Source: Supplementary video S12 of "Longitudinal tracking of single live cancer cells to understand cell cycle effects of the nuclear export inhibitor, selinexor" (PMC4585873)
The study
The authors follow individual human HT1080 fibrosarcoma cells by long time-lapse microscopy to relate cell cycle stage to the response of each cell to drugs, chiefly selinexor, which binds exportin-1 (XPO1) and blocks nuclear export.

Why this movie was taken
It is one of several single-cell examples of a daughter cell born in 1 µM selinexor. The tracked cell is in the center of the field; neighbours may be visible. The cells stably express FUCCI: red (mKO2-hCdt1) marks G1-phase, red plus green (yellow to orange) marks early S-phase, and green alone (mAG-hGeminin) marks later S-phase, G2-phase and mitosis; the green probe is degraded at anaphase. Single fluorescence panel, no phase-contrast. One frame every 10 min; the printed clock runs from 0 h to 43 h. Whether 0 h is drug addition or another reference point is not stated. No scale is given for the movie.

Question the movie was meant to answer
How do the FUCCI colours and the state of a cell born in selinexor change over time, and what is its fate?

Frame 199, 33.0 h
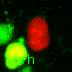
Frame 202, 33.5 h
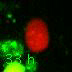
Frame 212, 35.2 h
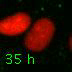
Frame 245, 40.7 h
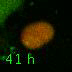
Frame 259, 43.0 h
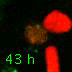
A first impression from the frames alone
Nuclear Cdt1 probe disperses into a perinuclear haze for about 2 h, then returns to a smaller nucleus that re-expands. Seen: the nucleus is already a little dimmer at 35.2 h, dims clearly by 35.5 h and is a faint haze wider than the nucleus at 36.8 h. It is bright again by 37.5 to 38.0 h, at first smaller, while an adjacent G1 nucleus stays sharp and bright. Inference: envelope rupture with resealing and re-import would explain the haze and the fast return. Two features fit less well: the loss is spread over about 1.5 h, whereas ruptures usually empty a nucleus in minutes, and a smaller nucleus that later flattens is also what rounding and re-spreading would give. Repeated leaks, a slow failure of nuclear retention under XPO1 block, or a transient detachment that the cell survives are all open. Any of these would be unusual in an interphase cell and is not in the background.

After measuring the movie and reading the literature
Arrested nucleus may leak, then refill
In one cancer cell kept in a nuclear-export blocker, the nucleus lost most of its red marker while a red haze appeared around it in two brief episodes and one long one, then brightened again within about 40 minutes; a leaking nucleus is the likelier cause, but a cell lifting out of focus is not excluded.

A nucleus holds its Cdt1 marker only while its envelope is intact. In one selinexor-treated HT1080 cell that containment may have failed and recovered. The tests that would prove it (phase, z-stack, rupture marker, drug-free counts) cannot be run on this movie, and one test that could be run, conservation of red, went against it.

What is seen. From 35.3 h the nucleus dims, reaches a trough at 36.8 h and is bright by 37.5 h. Haze outside the nucleus appears at 35.7 h, vanishes in the next frame, reappears at 36.0 h, fades, then builds to 0.24 of the nuclear core at 36.8 h and is essentially gone by 37.5-37.7 h. All eight frames above threshold, of 220 usable, fall in this window; S11 and S13 have none. The event therefore occurs in 1 of 3 measured cells; S14, S15 and S17 were only glanced at. Nuclear area holds during the early dimming, falls from about 585 to 363 px, and returns to 606 px over two hours. A touching neighbour is unaffected.

Why a leak is favoured, at about 60%. Resynthesis cannot triple a signal in half an hour that took about 30 h to build. In the two brief pulses a fairly sharp nucleus stands on a flat shelf reaching about 17 px, which a blur of the same nucleus does not reproduce.

What counts against it. The haze explains only part of the red lost: the window total falls from 111k to 55-60k with at most 29k in the haze. The first drop precedes the shelf, the nucleus does not rebound at f216, and edges stay soft after refill. A cell lifting or rounding out of focus (about 30%) explains these better, especially if the movie came from the paper's spinning disc, and treated cells do retract before death. The brief pulses are one frame each.

What is known. Fig. 4d plots this cell with an unremarked dip at about 46 h that corresponds imperfectly, by offset, to the trough; a nuclear-ROI mean cannot show where signal went, and nothing I read discusses it. Reversible interphase rupture is established in HT1080, repeated ruptures too. XPO1 restrains nuclear CHMP7 assembly, so a drug link is plausible, but searches found no rupture report with selinexor.

Verdict. Dimming, haze and refill are real. A leak is the likelier reading, a known kind of event in one cell. Mechanism, drug effect and links to the later geminin rise and death are untested.

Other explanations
1) The cell rounds or lifts out of focus and resettles: about 30%. FOR: missing total red; smaller, brighter nucleus that flattens; soft edges f222-231 (about 4 px falling to 2 px); autofocus in transmitted light lets one cell leave focus alone; selinexor-treated cells retract and round before death in the phase movie S15, and the tracked cell in S14 contracts. AGAINST: two-component profile at f215/217; area unchanged while brightness halves (f212-220); a widefield blur conserves signal and needs about 22 px radius to match the centre. The paper also used a spinning disc and does not say which instrument made S12; optical sectioning would weaken this objection. Leak and lifting may both occur.
2) Slow retention failure under XPO1 block: about 4%; fast refill argues against it.
3) Probe degradation then resynthesis: <3%; refill too fast.
4) Aborted mitosis-like envelope breakdown: about 2%; red, green-negative cell, no condensed figure.
5) Neighbour swap, illumination or encoding artefact: <2%; position continuous, neighbour unaffected. Compression could still contribute to the two single-frame pulses.

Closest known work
Nearest: PMC8657813 (opened by passages): HT1080 cells with mCherry-NLS show transient interphase nuclear envelope ruptures, scored by cytoplasmic accumulation and recovery, control cells included. Same cell line, reporter logic and reversible leak. What is left as new: one such candidate event in a selinexor-treated, FUCCI-staged, G1-arrested cell followed to death.
PMC13761373 (opened by passages): nuclear blebs lead to multiple ruptures; HT1080 included. Same: repeated ruptures. Differs: blebs, no export inhibitor.
PMC12715200 (opened by passages): XPO1 exports CHMP7 and limits LEMD2-CHMP7 assembly; LMB enlarges LEMD2 foci in CHMP7-NLS cells. A possible mechanism; no spontaneous leaks under selinexor in the passages read.
PMC8324300 (opened by passages): LMB on HeLa GFP-CHMP7 cells; background only.
PMC9773396 (abstract only): envelope permeability in parvovirus infection. PMC6627020 (abstract only): HT1080 Fucci nuclei in pores.
PMC4833568 unavailable. Searches for rupture with selinexor, CRM1 or LMB found no such report.

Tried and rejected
- Conservation of red in the window: tested and failed (111k to 55-60k to 92k, haze at most 29k). Counted against the leak.
- Blurred-template fits: high residuals from shape mismatch; best radius 6-15 px with amplitude 0.42-0.6 at f217-224. A dimming defocus with optical sectioning would give that too, so they do not decide.
- Centre-pixel traces in S11, S14, S17 drop abruptly, but can come from off-centre movement; not counted.
- f196-197 fits merge with neighbour debris; discarded.
- Green as a second marker: too faint in the dip (8-16 units).
- Fig. 4d could not be digitised; values read by eye.
- The green rise is not evidence for a leak and is kept only as sequence.

